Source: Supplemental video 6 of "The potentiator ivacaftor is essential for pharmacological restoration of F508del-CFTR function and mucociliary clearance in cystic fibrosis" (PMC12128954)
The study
The authors grow nasal epithelial cells from cystic fibrosis patients homozygous for F508del-CFTR at air-liquid interface and compare CFTR modulator treatments: vehicle, elexacaftor/tezacaftor (ET), or elexacaftor/tezacaftor/ivacaftor (ETI). They measure chloride currents, mucus properties and mucociliary transport.

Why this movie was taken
It belongs to the mucociliary transport assay. The label reads ETI, so this is a culture given all three drugs. Cultures were washed, 2 µm fluorescent (Nile red) polystyrene beads were added to the apical surface, and imaging was done about 3 days after treatment, without further washing so that mucus could accumulate. Wide-field fluorescence, 2.5× air objective, one image per second for 1 min; single panel. Beads were tracked with FIJI TrackMate; the magenta circles and coloured lines are presumably its detected spots and tracks. The meaning of the line colours is not stated. The printed 'T = 1 min' is the same in the first and last frames, so it is not a running clock. Scale bar 500 µm.

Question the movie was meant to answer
Do beads on the culture surface move under this treatment, and if so, how far and in what pattern?

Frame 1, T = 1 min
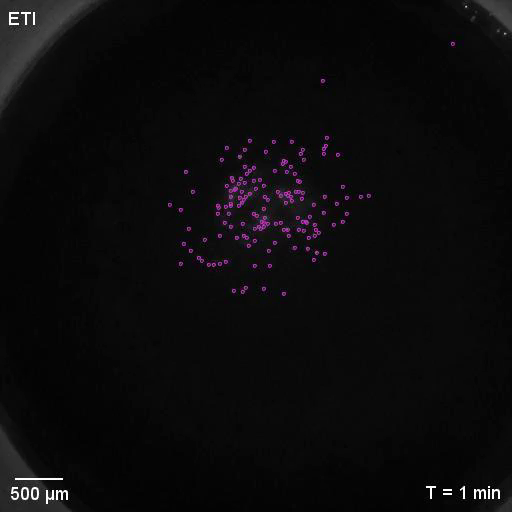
The system is a nasal epithelium from a cystic fibrosis donor, grown into a sheet at air-liquid interface. In such cultures ciliated cells beat in a thin liquid layer while secretory cells supply mucins, and the beating cilia push the overlying mucus along. Chloride and bicarbonate leaving through CFTR draw water and help mucins unfold. F508del-CFTR misfolds and mostly fails to reach the apical membrane, so mucus becomes concentrated and sticky and can stall on the cilia. Elexacaftor and tezacaftor help the protein fold and reach the surface, and ivacaftor holds the channel open longer. The beads probe whether, after about 3 days of all three drugs and unwashed mucus, ciliary force still reaches the mucus and moves it.

At the start, most detected beads lie in one patch about 2 mm across, well inside the insert wall, with only a few strays. Such clustering could mean that mucus has gathered them, perhaps at the centre of a swirl, but uneven seeding would look the same. A short curved row of beads at the patch edge hints at a circular path or a mucus strand. Cilia and mucus are not resolved, and no tracks are drawn yet, so this frame cannot say whether the beads are moving.

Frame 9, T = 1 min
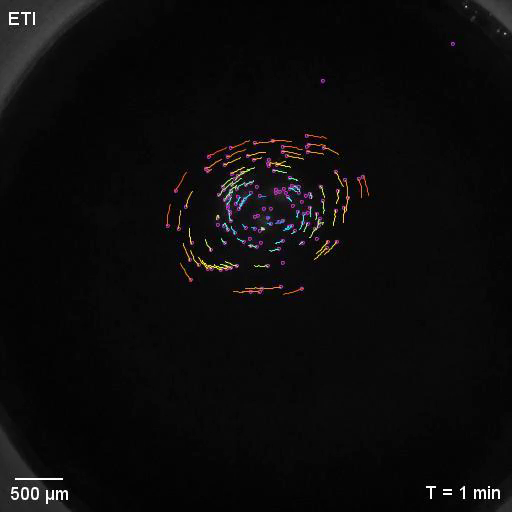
Ciliary force is reaching the mucus: the beads now circle counterclockwise around a common centre in the patch, so neighbouring ciliated cells must be pushing in a coordinated, curving direction. Outer beads cover roughly 200 µm, about 25 µm/s if each movie frame is one second, while those nearer the centre move much less. Travel rises roughly with radius, as if the layer turns almost as one piece. Mucins may hold the layer together, but cohesion is not the only explanation: in bronchial cultures, ciliary density and alignment increase away from a swirl's centre, so the push itself grows with radius, and beads circle even after mucus is washed off (PMC5799192).

The curved row of beads slides along its own arc, which favours a circular path, and the patch's centring on the rotation makes chance seeding less likely. No clear inward drift shows the swirl gathering beads, however. Two strays outside it stay put, stuck or beyond the moving layer. The companion vehicle and ET cultures also swirl, but at no more than about 4 µm/s. Circling therefore does not need ETI; its speed here fits better mucus transport under ETI, although one culture per treatment cannot prove it.

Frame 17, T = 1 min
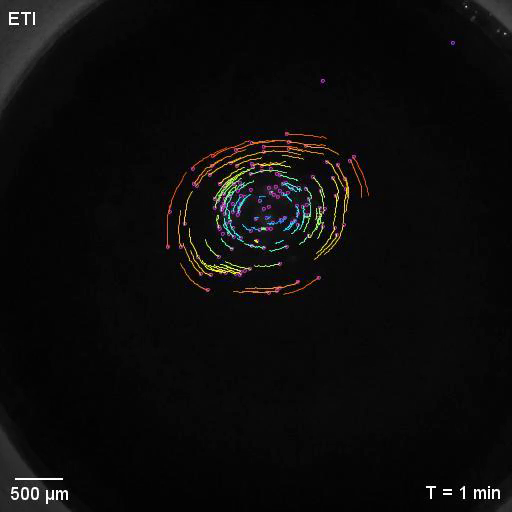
The cilia keep driving the mucus in the same direction at a steady pace: outer beads add another 200-240 µm along their arcs, close to what they covered before, with no visible pause or reversal. Sustained speed suggests that the mucus is not stalling on the cilia in this area. Beads about halfway in travel roughly half as far, so both groups turn through a similar angle, about 12°. At this rate, a full turn would take around four minutes.

The curved row of beads slides on as a group, as cohesive mucus would, but close neighbours stay together in any smooth flow, so this says little about mucin coupling. The paths are oval, and some beads move closer to the centre along the upper edge while others move away on the left, so the layer probably shears or stretches rather than turning as a rigid disc. There is still no overall inward gathering, and the two strays remain essentially fixed.

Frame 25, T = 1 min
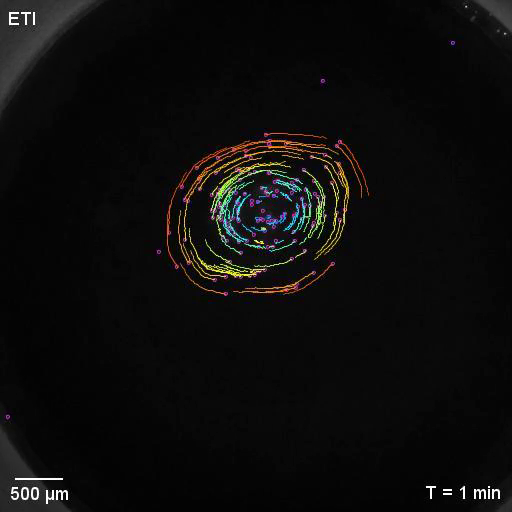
The cilia are still pushing the mucus around the same circuit without slowing: outer beads advance another 200-225 µm, bringing their total to about 650 µm. Trailing beads now run into the paths left by those ahead, and the outer arcs are joining into nested ovals. Each spot on the epithelium therefore seems to push the mucus in one fixed direction, probably set by a stable local alignment of ciliary beating.

Outer beads keep nearly the same speed all around the oval, yet turn through more angle along its near, upper side (roughly 14° versus 11-12° elsewhere). This fits the earlier idea of a layer that deforms as it circulates. Because the arcs join rather than spiral inward, the swirl is recirculating mucus, not concentrating it now; any gathering would have come earlier. The two strays remain fixed, and two new detections without tracks are too brief to count as beads escaping.

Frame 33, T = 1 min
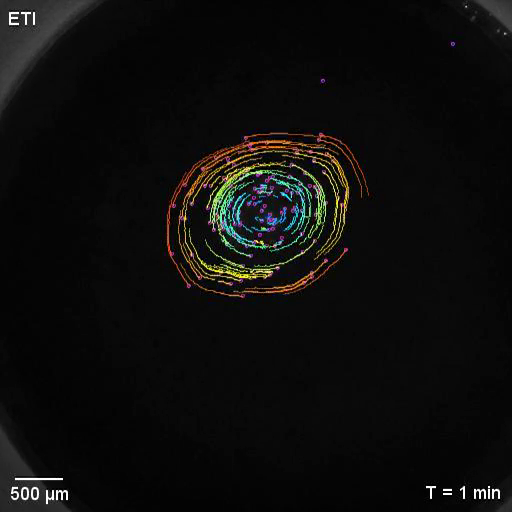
The cilia keep pushing the mucus around the same closed circuit at a nearly undiminished pace. Outer beads advance another 180-240 µm, for a total of roughly 850 µm, with no pause or burst. An outer bead arriving from the far side now passes where the bead ahead of it began and follows nearly the same line. This strengthens the view that ciliary alignment in the underlying cells sets a stable path, and the mucus is still recirculating rather than spiralling inward.

Beads about halfway out cover 110-150 µm and turn about 14°, against 11-14° for outer beads, so the layer turns nearly together with only mild shear. Mucin cohesion may couple it, or ciliary drive may rise with distance from the axis, as measured in bronchial swirls (PMC5799192); the beads cannot separate these. Central beads barely travel, but that need not mean stuck mucus: they lie near the swirl's axis, where speed should approach zero. The two untracked detections are gone, so they give no evidence of escape; the strays remain essentially fixed.

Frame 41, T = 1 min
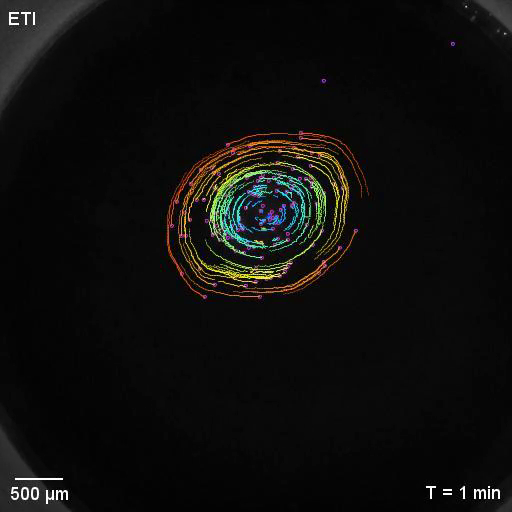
The ciliated cells keep the mucus turning on the same closed circuit with no pause or clear slowing. Outer beads add another 180-230 µm, bringing their total to just over 1 mm, and turn about 11-14°, so the estimate of roughly four minutes per revolution still holds. A short row of beads spread across neighbouring paths advances about 150 µm as a group and stays together. The mucus is therefore deforming little locally, which entangled mucins could explain, but so could any smooth flow.

Such steady turning probably needs cilia whose beat directions curve around the axis. In other airway cultures, ciliary alignment and surface flow can reinforce each other to form swirls (PMC7242329); the airway instead has a long-range axis that clears mucus outward. Here force is transmitted, but mucus within the swirl is recirculated. Neither inward gathering nor escape is evident. The nearer stray shifts at most about 10 µm, too little to show that it has joined the flow.

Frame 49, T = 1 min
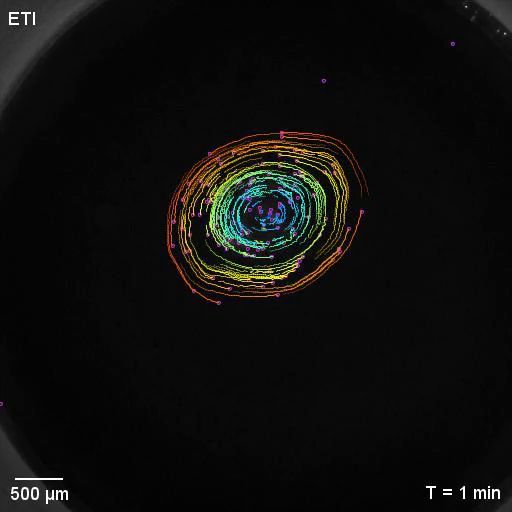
The cilia keep the mucus circulating at the same overall pace. Most outer beads add another 190-220 µm, for a total of roughly 1.2 mm, and turn about 12-14°. The leading bead on the far lower-left edge covers only about 160 µm and turns about 8°. Probably fewer or less well aligned cilia push there, or slower mucus beyond the swirl drags on its rim. One bead cannot separate these, and it has not been thrown outward or stopped.

On the right, an outer bead is now within about 200 µm of where the beads ahead of it began, heading onto their line, so the circuit is nearly closed there. The short row still advances together by about 130-150 µm, which again fits cohesive mucus. The nearer stray stays fixed only about 0.6 mm beyond the moving rim, so the drive either fades across that gap or the bead is stuck to the surface.

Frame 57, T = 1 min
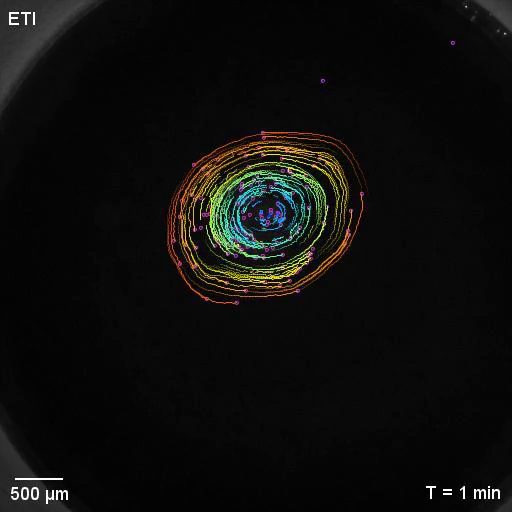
The cilia are still turning the mucus at nearly the same pace: outer beads cover another 185-210 µm over most of the circuit, bringing their total to roughly 1.4 mm, about a quarter of the loop. The slow stretch at the far lower-left now looks like a property of the place rather than of one bead. The leading bead picks up from about 160 to 185 µm as it leaves, while the bead behind it drops from about 210 to 170 µm on entering. Because the leading bead speeds up while still at the rim, general drag from outside is less likely; a local patch of sparser or less well aligned cilia would probably do this, though locally thicker mucus could too.

On the right, the incoming bead reaches the place where those ahead began, within about 50 µm of their line. The circuit there is nearly closed, again pointing to recirculation without net gathering or escape. The nearer stray stays essentially fixed. About 0.1 mm outside the left rim, a detection lasting one frame returns at the spot where one appeared 28 s earlier. It is not an escaping bead; a faint object is probably stuck there, so the moving layer may end sharply at the rim, or the object may lie beneath it.

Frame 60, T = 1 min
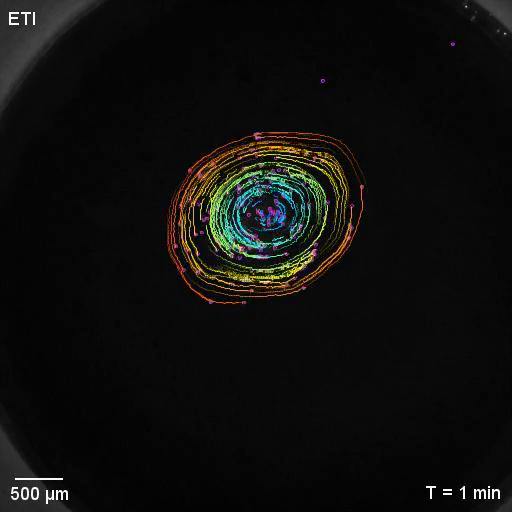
The cilia are still turning the mucus at close to its earlier pace when the record ends. This interval is only about 3 s, so the outer beads advance just 50-80 µm, roughly 17-27 µm/s. Their total is nearly 1.5 mm in the minute, about a quarter-turn. No bead completes a circuit, so the closed loop is inferred from beads following one another's paths; on the right, the incoming bead now moves along the line taken by those ahead.

At the far lower-left, the bead in the slow stretch covers about 50-60 µm while the one leaving it covers about 70 µm. This mildly supports weaker or less aligned cilia there, though tracking error is a sizeable part of the difference.

Within this swirl the mucus is mobile and recirculating, with no clear gathering or escape. Outside, the strays stay essentially fixed, so transport across the rest of the epithelium remains almost unsampled.

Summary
In this CF nasal culture, treated with all three drugs, ciliated cells are probably turning a patch of mucus about 2 mm across. Cilia and mucus are not resolved; the beads report their combined action. At 0 s the beads are clustered. By about 8 s they are circling counterclockwise. Times come from frame count at one image per second, since the printed clock does not run. Outer beads keep about 20-27 µm/s over most of the circuit, reaching about 0.42 mm by 16 s, 0.85 mm by 32 s, 1.25 mm by 48 s and 1.5 mm by the end. That is about a quarter-turn, or roughly four minutes per revolution. Turning slows slightly over the minute, perhaps by 5-10%, without a pause. Inner beads travel less but turn at similar rates, about 1.6° per second against 1.4° at the rim, so shear is mild. Later beads follow the paths of those ahead, so each place on the epithelium keeps pushing one way. No net gathering or escape is visible. Two strays stay essentially fixed outside.

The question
Yes, beads move under ETI, in steady, nested oval paths around one centre. The first frame shows positions only; by 16 s the arcs and their direction are clear, and by 32-48 s the circuit is nearly outlined. Outer beads travel about 1.5 mm in the minute, beads halfway out about half that, and central beads very little, as expected near the axis. The companion vehicle and ET cultures also swirl, but their fastest beads reach only about 3.6 and 2.5 µm/s, with the vehicle swirl turning clockwise. The swirl pattern therefore does not need ETI; the roughly sevenfold higher speed fits an ETI benefit, but one culture per treatment cannot separate drug effect from differences between cultures. The movie answers clearly for this swirl and only partly for the whole epithelium, because almost no beads sample the rest. Circular motion is also not the directed clearance of an airway.

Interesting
1. The mucus turns almost as one piece. Mucins may couple it mechanically, or cilia may push harder farther from the axis, as measured in bronchial swirls, where density and alignment rise with radius (PMC5799192). Near-uniform turning is well supported; its cause is not. Test: repeat after washing or with a mucin-reducing agent, and map ciliary beat frequency and direction.

2. Nearly all beads sit inside the swirl, yet none clearly drift in during the minute. Many more beads lie outside the swirls in the vehicle and ET cultures, so a faster swirl may have gathered its beads earlier, or seeding may have differed. The nearer stray, 0.5-0.6 mm beyond the rim, and a faint object detected twice at one spot about 0.1 mm outside it may mark an undriven region or be stuck. Confidence is low. Test: film from bead addition, then add evenly spread beads and stain cilia and mucins across the insert.

3. Two successive outer beads slow on the far lower-left edge, and the first speeds up on leaving. Sparser or less aligned cilia, or thicker local mucus, could do this. Confidence is low to moderate. Test: film several revolutions, then compare local speed with cilia density, beat alignment and mucus thickness.

